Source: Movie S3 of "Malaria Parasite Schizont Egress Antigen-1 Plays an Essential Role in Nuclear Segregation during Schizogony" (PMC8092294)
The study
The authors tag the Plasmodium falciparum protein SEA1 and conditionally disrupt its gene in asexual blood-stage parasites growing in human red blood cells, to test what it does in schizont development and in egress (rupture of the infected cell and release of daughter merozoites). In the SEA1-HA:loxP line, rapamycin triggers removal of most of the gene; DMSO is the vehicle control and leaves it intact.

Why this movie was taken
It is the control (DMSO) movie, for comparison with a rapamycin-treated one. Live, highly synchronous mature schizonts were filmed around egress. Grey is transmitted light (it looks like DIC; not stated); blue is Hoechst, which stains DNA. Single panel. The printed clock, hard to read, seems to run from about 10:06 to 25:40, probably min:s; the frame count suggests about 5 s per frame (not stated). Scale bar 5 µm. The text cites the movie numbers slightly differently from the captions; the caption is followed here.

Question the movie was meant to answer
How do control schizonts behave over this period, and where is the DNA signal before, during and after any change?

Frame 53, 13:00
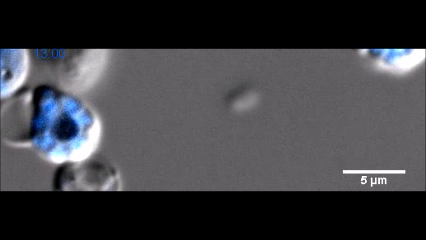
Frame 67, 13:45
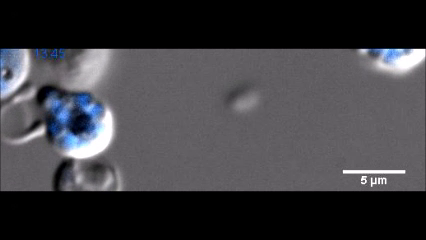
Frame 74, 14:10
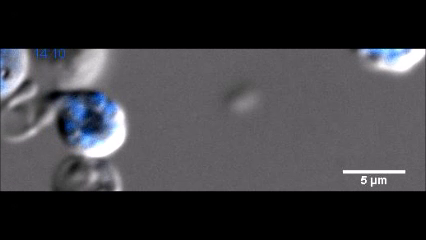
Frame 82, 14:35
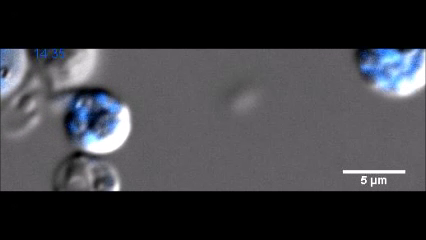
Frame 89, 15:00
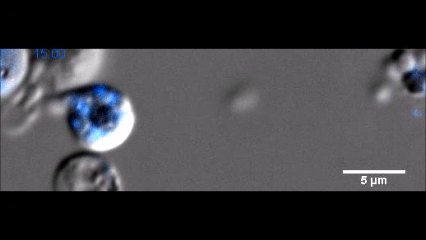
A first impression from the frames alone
An apparently emptied red cell beside the schizont collapses, folds and turns into a beaded, flexible strand over several minutes. Seen: the outline encloses an interior as grey as the medium (13:00-14:10), unlike the strongly contrasted cells around it. It then becomes wavy folds (14:35-16:20), two small bodies (17:00), thin strands (18:05-19:00) and rows of beads (20:45-22:30), and is gone from view by 23:00. No clear Hoechst follows it. Inference: this is a red cell that has lost its haemoglobin, perhaps the ghost of an earlier egress or a lysed neighbour, whose membrane slowly breaks into linked vesicles. In other work, membrane left after egress ends as linked vesicles. Here the change takes minutes and happens next to a schizont that is still sealed. One continuous object is assumed; it leaves the focal plane at times.

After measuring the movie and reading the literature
Emptied red cell beads beside unreleased malaria parasites
In a control film, what looks like the emptied membrane of a red blood cell folds and is replaced by rows of beads over several minutes beside malaria parasites not yet released, and a second film shows one cell go through the whole sequence.

What could not be tested comes first. No membrane, haemoglobin or vacuole marker was filmed and there is no 3D view, so who owns the structure, whether it is one object, whether the parasite's vacuole is closed, and why the cell emptied remain open.

When malaria parasites leave a red cell, the vacuole usually breaks first; the red cell membrane then ruptures and forms linked vesicles in about 0.4 s. The first reader saw something slower beside one control schizont.

The stages are real. A thin-walled, pale compartment lies against the schizont from frame 1. Its walls are drawn out as the schizont moves 4.4 µm, then come folds, ridges, two bodies, faint lines and rows of beads, gone by about 23:00. Beads are 0.8-1.4 µm apart with no Hoechst above nearby background. Continuity is not shown: between frames 128 and 190 only fragments are in focus, and some beads enter from the field edge. The interior is also slightly brighter than the medium.

Movie S2 shows whole cells. In one of nine followed, hand-picked DMSO cells, the clear envelope around the parasite body is smooth at 08:20, scalloped at 10:00, beaded by frame 253, and merozoites are free by frame 391. A second probably does the same. Three others bead ambiguously, four do not bead, and one of eight RAP cells is ragged. In the clear cell the body is lumpy during beading and few beads remain at 20:00, so its vacuole may already have opened. This gives an existence case, not a frequency.

By analogy the S3 'neighbour' could be the main schizont's own emptied host cell: the walls are contiguous and a tether remains. Against this, the S3 body keeps strong contrast and shows no envelope around it until it ruptures at 23:50. A separate lysed neighbour is a serious rival.

In the passages and Fig. 5 I read, the source scores egress, dispersal and residual bodies and does not mention this. Other figures were not opened. The nearest papers already have the parts: tethered, vacuole-enclosed schizonts extruded from hemolysed cells, ionophore-induced extrusion and blebbing, and uninfected ghosts vesiculating in 5-8 min in low-salt medium. What is left is their appearance in control cells without such provocation, in one clear and one probable cell; lysis from handling or light was not excluded.

Verdict: stages real, continuity unproven, a new case of a known kind of modest interest. Red cell membrane and vacuole labels in 3D would settle ownership and order.

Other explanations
1. Ghost of a separate lysed neighbour (about 30%). For: field edge hides its origin, other cells adjoin, S3 body keeps high contrast. Against: contiguous walls and tether.
2. Remnant of an earlier normal egress (about 10%). Against: such membrane is reported to vesiculate in about 0.4 s, and this outline was smooth for minutes.
3. Outline and beads are unrelated objects drifting through the plane (about 20%; cuts across the ownership options). For: gap at 128-190 and edge entry. Against: same place; S2 cell 410,615 goes from smooth rim to beads, but that is one cell.
4. Merozoites (about 5%). Against: linked, weaker contrast, no Hoechst; but many free merozoites also show little Hoechst.
5. Focus or compression artefact (under 5%). Focus jumps at 80, 115, 136-139 and 230 and duplicated frames are real but do not make rows that deform together.
Photodamage or handling as the cause of emptying: untested, compatible with any of 1-2 and the best explanation.

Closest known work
Nearest: PMC5612957 (opened), hemolysed infected cells extrude vacuole-enclosed schizonts tethered to the ghost. Differs: provoked by high-potassium buffer; beading not described in the passages read.
PMC3564835 (opened): ionophore gives vacuoles extruded from haemolysed cells and blebbed, shed red cell membrane from immature schizonts. Very close in parts; drug-induced.
PMC4233320 (opened): lysed uninfected ghosts become linked vesicles in 5-8 min in low ionic strength medium; egress membranes in about 400 ms. Same end form and time scale; different medium and cells.
PMC5500368 (opened): host membrane vesiculates after egress, often with PVM rupture shortly before.
PMC13183284 (opened): PVM rounds 8-10 min before egress and ruptures before the red cell membrane.
PMC5824807 (abstract only): vesiculation in P. berghei gametocyte egress.
Left as new: only that, in control cells without a provoking drug or salt buffer, one clear and one probable cell bead before release.

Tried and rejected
Regional contrast mainly follows the schizont moving away and was not used. The scale-bar script failed in a check and was rerun in a check. Bead peaks in S2 (3-8 per frame, 5.2-6.4 px, bar 43 px = 10 µm) may include parasite edges, so no size is claimed. DMSO versus RAP: no comparison claimed, cells chosen by eye. Withdrawn from my first version: '8-10 min fully beaded around a closed vacuole' and 'beaded at 20:00'; frame 361 shows most beads gone, and closure was never tested. The S2 'four clear repeats' is cut to one clear and one probable.

